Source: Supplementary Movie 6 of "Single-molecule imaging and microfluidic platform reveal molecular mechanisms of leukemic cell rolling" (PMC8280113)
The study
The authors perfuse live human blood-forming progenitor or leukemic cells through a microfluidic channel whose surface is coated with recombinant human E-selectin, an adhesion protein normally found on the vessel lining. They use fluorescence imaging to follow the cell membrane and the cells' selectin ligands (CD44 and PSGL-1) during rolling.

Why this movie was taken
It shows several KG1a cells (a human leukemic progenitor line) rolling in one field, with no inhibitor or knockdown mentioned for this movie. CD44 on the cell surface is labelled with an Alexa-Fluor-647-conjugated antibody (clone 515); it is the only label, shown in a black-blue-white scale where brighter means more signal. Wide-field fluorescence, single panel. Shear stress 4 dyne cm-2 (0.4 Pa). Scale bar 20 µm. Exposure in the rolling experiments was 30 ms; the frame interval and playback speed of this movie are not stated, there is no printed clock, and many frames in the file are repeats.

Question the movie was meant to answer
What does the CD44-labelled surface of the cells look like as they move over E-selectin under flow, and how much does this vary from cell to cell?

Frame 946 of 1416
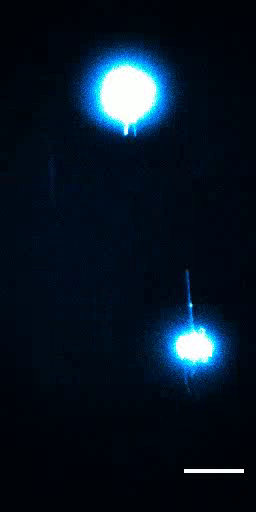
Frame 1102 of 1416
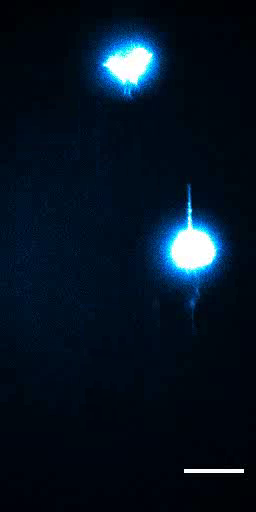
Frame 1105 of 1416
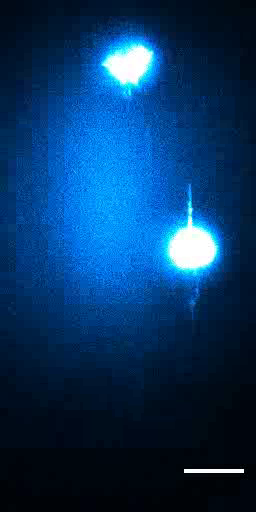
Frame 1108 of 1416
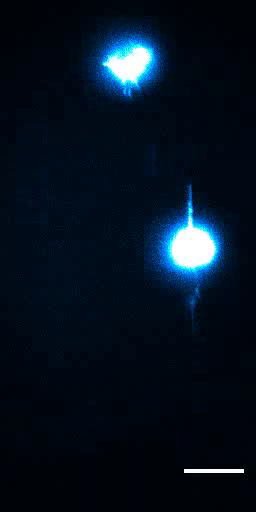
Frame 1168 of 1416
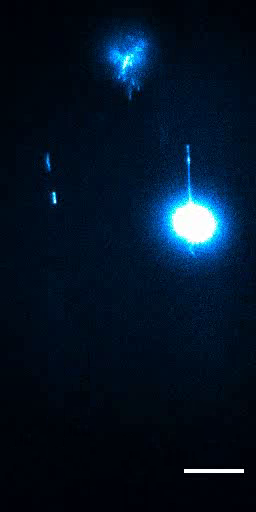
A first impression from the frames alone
The main CD44-bright bead behaves as a boundary that divides the tube into two segments. A second bead runs outward about 13 µm and stops at the main bead, which barely moves. At 847 the strand is sharp from body to bead but broad beyond it. During retraction the bead-to-tip segment stays near 12 µm in one strand and 4-5 µm in a later one, so shortening occurs mainly between body and bead. In the 1088-1108 strand the part nearer the cell is also brighter than the part beyond the beads. If flow drags beads outward, something must hold the main bead: a surface bond, a step in tube radius, a remnant of an actin-supported microvillus, or a trapped protein cluster. These explanations are inference.

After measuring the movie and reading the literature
Bright bead on a forward cell strand
On one thin strand ahead of a rolling leukemic cell, a small bright bead moves outward to a larger bead that later marks a change in brightness, but two other beaded strands do not show that the larger bead is a boundary.

The cause of the bead and of the brightness step could not be tested: there is only one label, no z-stack and no clock, and three of the four cell-strand measurements below come from a single cell. Supplementary pictures of CD44-labelled slings were not viewed.

Slings are membrane tubes that swing to the front of a rolling cell after a rear tether lets go. The first reader saw a bright CD44 bead that seemed to divide such a tube in two. I tested this with lab-frame kymographs and strand profiles.

On the first strand much of the description is there. A second bead runs outward 14.6 µm while the main bead shifts 1.4 µm. The joining falls in out-of-focus frames; afterwards one brighter bead remains. With the strand in focus, its cell side is 1.59±0.17 times brighter than the outer side. The sharp/broad contrast at frame 847 is focus.

The boundary reading fails outside that strand. A step is present on 1 of 2 usable strands, and a near-constant outer segment on 1 of 3 beaded slings. On the later strand the outer segment shrinks from 7.4 to 5.3 µm and the ratio is 0.91±0.08. In Movie 3 the outer segment falls from 6.7 to 1 µm while the bead is far from the cell. Even on the first strand it drops to 9.9 µm by frame 952.

Nor is the main bead held in place during retraction: it moves upstream at 0.156 px/frame, the tip at 0.182. Two-thirds of the cell-side shortening is the cell advancing. A patch carried on a tube reeled in at its base fits strands 1 and 3, at about 55%. It does not fit Movie 3, where the tip end shortens first, and it does not explain the step.

The step could come from two overlapping or fused tubes. An overlap in this movie gives about 1.8-fold at 1153-1162, but the ratio is inconsistent later and near the cell halo. The source shows merging tethers. A radius step is possible. Before the beads joined, the brightest part lay between them, which fits no simple two-segment tube.

Beads are expected: the source reports PSGL-1 clusters at anchoring points and actin patches on slings, and neutrophil tethers carry grape-like structures. What is left as new is one event: a bead's outward run to another bead on a sling, and the step seen there.

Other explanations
The probabilities below are for separate questions and need not add up.
(a) Overlap or fusion of a shorter with a longer tube as cause of the strand-1 step (about 35%). For: ratio 1.6. In this movie a longer sling appears over an earlier strand (tip at y≈185), and brightness past y≈189 is about 1.8 times that nearer the bead at 1153-1162 (4 frames). Tether merger is in Fig. 8a and Movie 7. Against: in later frames (1165-1192) that ratio falls to 0.8-1.6 and the region nears the cell halo, so this is weak support; no two legs were resolved on strand 1; the cellward part was dimmer before the beads joined.
(b) Radius or composition step at the main bead (about 15%). For: the step stays at the moving bead for 880-943. Against: none on strand 3; the pre-joining pattern has three segments.
(c) Surface bond at the main bead during retraction (about 5%). Against: it moves upstream. A brief hold at 844-868 is not excluded.
(d) Focus only: explains the 847 contrast, not the 880-943 step.
(e) Second bead sliding along the tube versus a membrane bulge travelling along it: cannot be separated.

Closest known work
Nearest: PMC4928115 (opened in passages): grape-like structures along tethers of rolling neutrophils, nature unknown, possibly microvillus remnants. Same: beads on tethers. Left as new: one bead's run to another and the brightness step at it, each seen once.
PMC8280113 (source, opened): clusters, actin patches, merger, retraction; no two-segment analysis in what was read.
PMC8230032 (opened in passages): tether review; membrane reservoir, slow retraction, coalescence known in vesicles and not known in rolling neutrophils.
Search abstracts only, not opened: PMC7018976 (beading from membrane heterogeneity), PMC6334941 (solid bodies moving along tethers, theory).

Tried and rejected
Focus-only origin of the step: rejected for 880-943 of strand 1. Surface bond of the main bead: rejected during retraction. Boundary as a general rule: rejected by strand 3 and Movie 3. Base shortening as a general rule: also contradicted by Movie 3. Strict addition of bead signals: not claimed (refocusing, display scaling, later fall to 5.5-8k). Repeat frames could not be mapped: kept frames always differ by more than about 4.5 units, so no speeds in time. Not done: Movie 1 segment lengths, Movies 4 and 5, supplementary pictures.

